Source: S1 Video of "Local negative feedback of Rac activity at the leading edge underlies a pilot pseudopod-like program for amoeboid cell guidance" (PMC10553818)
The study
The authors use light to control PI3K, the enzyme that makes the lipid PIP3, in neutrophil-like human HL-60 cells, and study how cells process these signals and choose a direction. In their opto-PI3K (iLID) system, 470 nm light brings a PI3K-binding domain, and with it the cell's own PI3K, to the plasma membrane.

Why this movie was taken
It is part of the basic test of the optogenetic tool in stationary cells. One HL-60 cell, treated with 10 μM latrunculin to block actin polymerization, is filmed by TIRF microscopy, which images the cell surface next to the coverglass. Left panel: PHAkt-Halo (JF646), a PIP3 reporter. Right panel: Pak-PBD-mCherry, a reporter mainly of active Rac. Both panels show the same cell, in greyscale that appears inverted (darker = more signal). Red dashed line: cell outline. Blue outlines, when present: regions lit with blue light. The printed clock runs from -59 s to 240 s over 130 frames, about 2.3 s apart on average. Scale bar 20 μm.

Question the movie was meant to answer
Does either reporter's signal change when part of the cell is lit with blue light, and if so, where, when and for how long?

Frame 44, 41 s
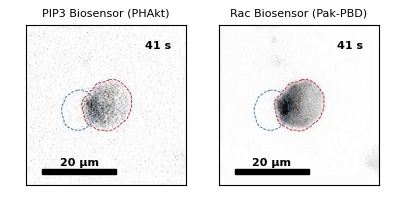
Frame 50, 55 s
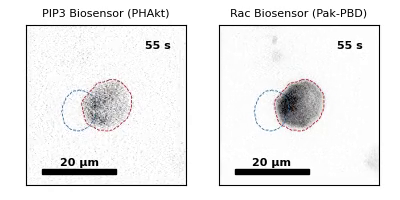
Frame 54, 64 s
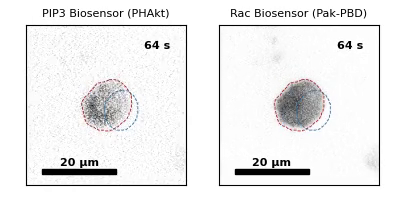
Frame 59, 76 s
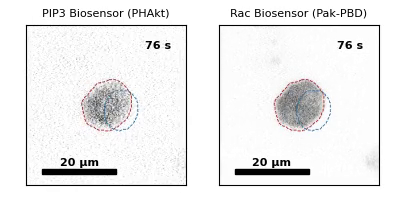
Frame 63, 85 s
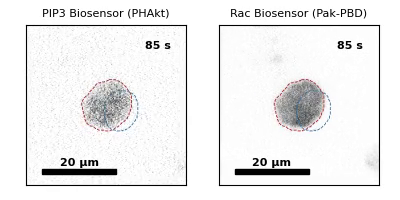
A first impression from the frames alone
Rac output adapts under constant light while PIP3 stays high, at two separate sites and with actin assembly blocked. Seen: at the first edge Pak-PBD is densest near 34-41 s and weaker at 60 s, with the light still on and PHAkt still enriched. At the second side it peaks near 101 s, about 40 s after the light moved there, and falls to a plateau still above rest while PHAkt stays polarized toward the light. Established: PIP3 helps recruit Rac GEFs, so high PIP3 alone predicts sustained Rac. Inference: a slow inhibitor of Rac builds up downstream of PIP3 and does not need new actin assembly. Candidates are GAP recruitment and loss of GEF output. The repeat at a fresh site and the late return of Pak-PBD to its starting level argue against bleaching. Whole-footprint flicker and limited reporter could still shape the peaks.

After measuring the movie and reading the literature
Rac fades under steady light, PIP3 stays
In one immobilised neutrophil-like cell, light keeps the lipid signal PIP3 high while the downstream Rac signal rises and then partly fades, with actin assembly blocked; this is a central result that the source paper already reports in many cells.

What cannot be tested here comes first. The movie has no inert membrane marker and no usable bleaching reference (two attempts failed), and it cannot reveal a cause.

What is seen, at 2 of 2 lit sites in 1 of 1 cell, is Rac output fading while its upstream lipid, PIP3, stays high and actin assembly is blocked. At the second side, the cleaner test, the Rac reporter falls from 2.80 times rest at about 101 s to 1.67 at 155-180 s under constant light, while the PIP3 reporter goes from 2.62 to 2.33. In the right third Rac loses 56% of its excess and PIP3 11%; an assumed 20% bleach still leaves 49%. Fifteen choices of mask and registration give 57-58% and 11-12%. Both reporters are imaged at the same membrane contact, so lifting of the cell is unlikely.

The first edge agrees but is weaker. Rac slips from 3.66 to 3.41 by about 50 s, then drops to 2.73 by the last lit frame, with PIP3 still high seconds later. That peak is partly clipped, and until 55 s Rac was still rising elsewhere, so spreading may explain the shallow part.

Several measurements cut against a stronger reading. The unlit left side also fades in the second phase (Rac 1.92 to 1.20, PIP3 1.79 to 1.51), so this movie does not show that inhibition is local. The second side was not fresh: Rac there stood near 1.75 before its own light. Its late peak is late PIP3, not slow Rac (half-rise 85 versus 87 s). Rac ends below its start (0.87), so the return to baseline is poor evidence against bleaching.

S5 Video, one more latrunculin cell without a PIP3 channel, repeats the Rac fade under local light (2.56 to 1.73). When the whole cell is then lit, the fresh side reaches 2.13 and the used side only 1.09, creeping to 1.23. That supports a local inhibitor, in 1 of 1 cell.

None of this is new. The source text states sustained PIP3 with transient Rac in latrunculin, plots it for many cells (Fig 3C-D; Fig 4A), measures recovery (S8), and backs it with GLISA (S9B) and Cdc42-null cells, where the fall is shallower (S10A). Two lit sides do not compete (S7). Candidate knockouts found no inhibitor; a 2026 model builds on the data. Only this cell's Rac trace is unplotted: S1 Fig shows its PIP3 alone. The finding is real, its interpretation matches the authors', and it is the paper's own result.

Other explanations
1. mCherry bleaching. For: baseline falls about 11%/min and the signal ends at 0.87; no in-frame reference worked. Against: PHAkt falls about 10%/min in the same window; Pak-PBD rises again at site 2 after site 1 falls; 20% correction leaves 49% loss; GLISA is bleach-free. Under 5% as main cause. The first reader's argument from return to start is weak, since it returns below start.

2. Membrane lifting or focus. Against: PHAkt in the same evanescent field holds, footprint stable. Under 3%. No inert marker.

3. Limited reporter or spreading. For: at site 1 centre and right keep rising to 55 s while the left is flat. Against: from 101 to 180 s left, middle and right fall together, and GLISA does not use the live reporter. About 10% at site 1, under 5% at site 2.

4. A cell-wide rather than local inhibitor. For: the unlit left also fades at 101-180 s, though its PHAkt also drops (1.79 to 1.51). Against: S5 used-side suppression, Fig 3C-D. Not excluded by S1 alone; about 10% overall.

5. PIP3 decline: excess falls only 11-18%; too small.

6. PIP3-driven feedforward: not separable in this movie; the authors argue against it from ramp and EHT1864 data.

7. Display clipping flattens the first peak but cannot create a fall.

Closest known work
Nearest: PMC10553818 (source, opened): same cells, drug, reporters and conclusion. Left as new: only the unplotted left-then-right Pak-PBD trace of this one cell.
PMC12874148 (opened at passages): 2026 model fitted to these data; same Rac overshoot and decay, explained by a Rac-driven inhibitor; theory only, inhibitor unidentified.
PMC8595684 (opened at passages): optogenetic GPCR; Cdc42 response attenuates under prolonged input and still does in latrunculin A; differs in GTPase, input, and finding no refractory period.
PMC2518103 (opened at passages): synthetic PI3K or Rac activation in HL-60; PIP3 still forms in latrunculin; no Rac adaptation in the passages read.
PMC7949024 (Myo9b RhoGAP; abstract only): candidate class, no direct test.

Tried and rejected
Bleaching as main cause (20% correction). Footprint loss, duplicate frames, clipping. Panel misregistration and mask size (15 settings). A bleaching reference from the corner object failed twice: first on background outside the panel (about -3), then on pixels that include the panel border; neither is used. The S5 neighbour cell drifted from 24 to 20 raw but is another movie. First cell-mask attempt failed. 'Slow Rac explains the 40 s delay' rejected: PHAkt rises equally late. Locality of the fade from S1 alone: not supported.

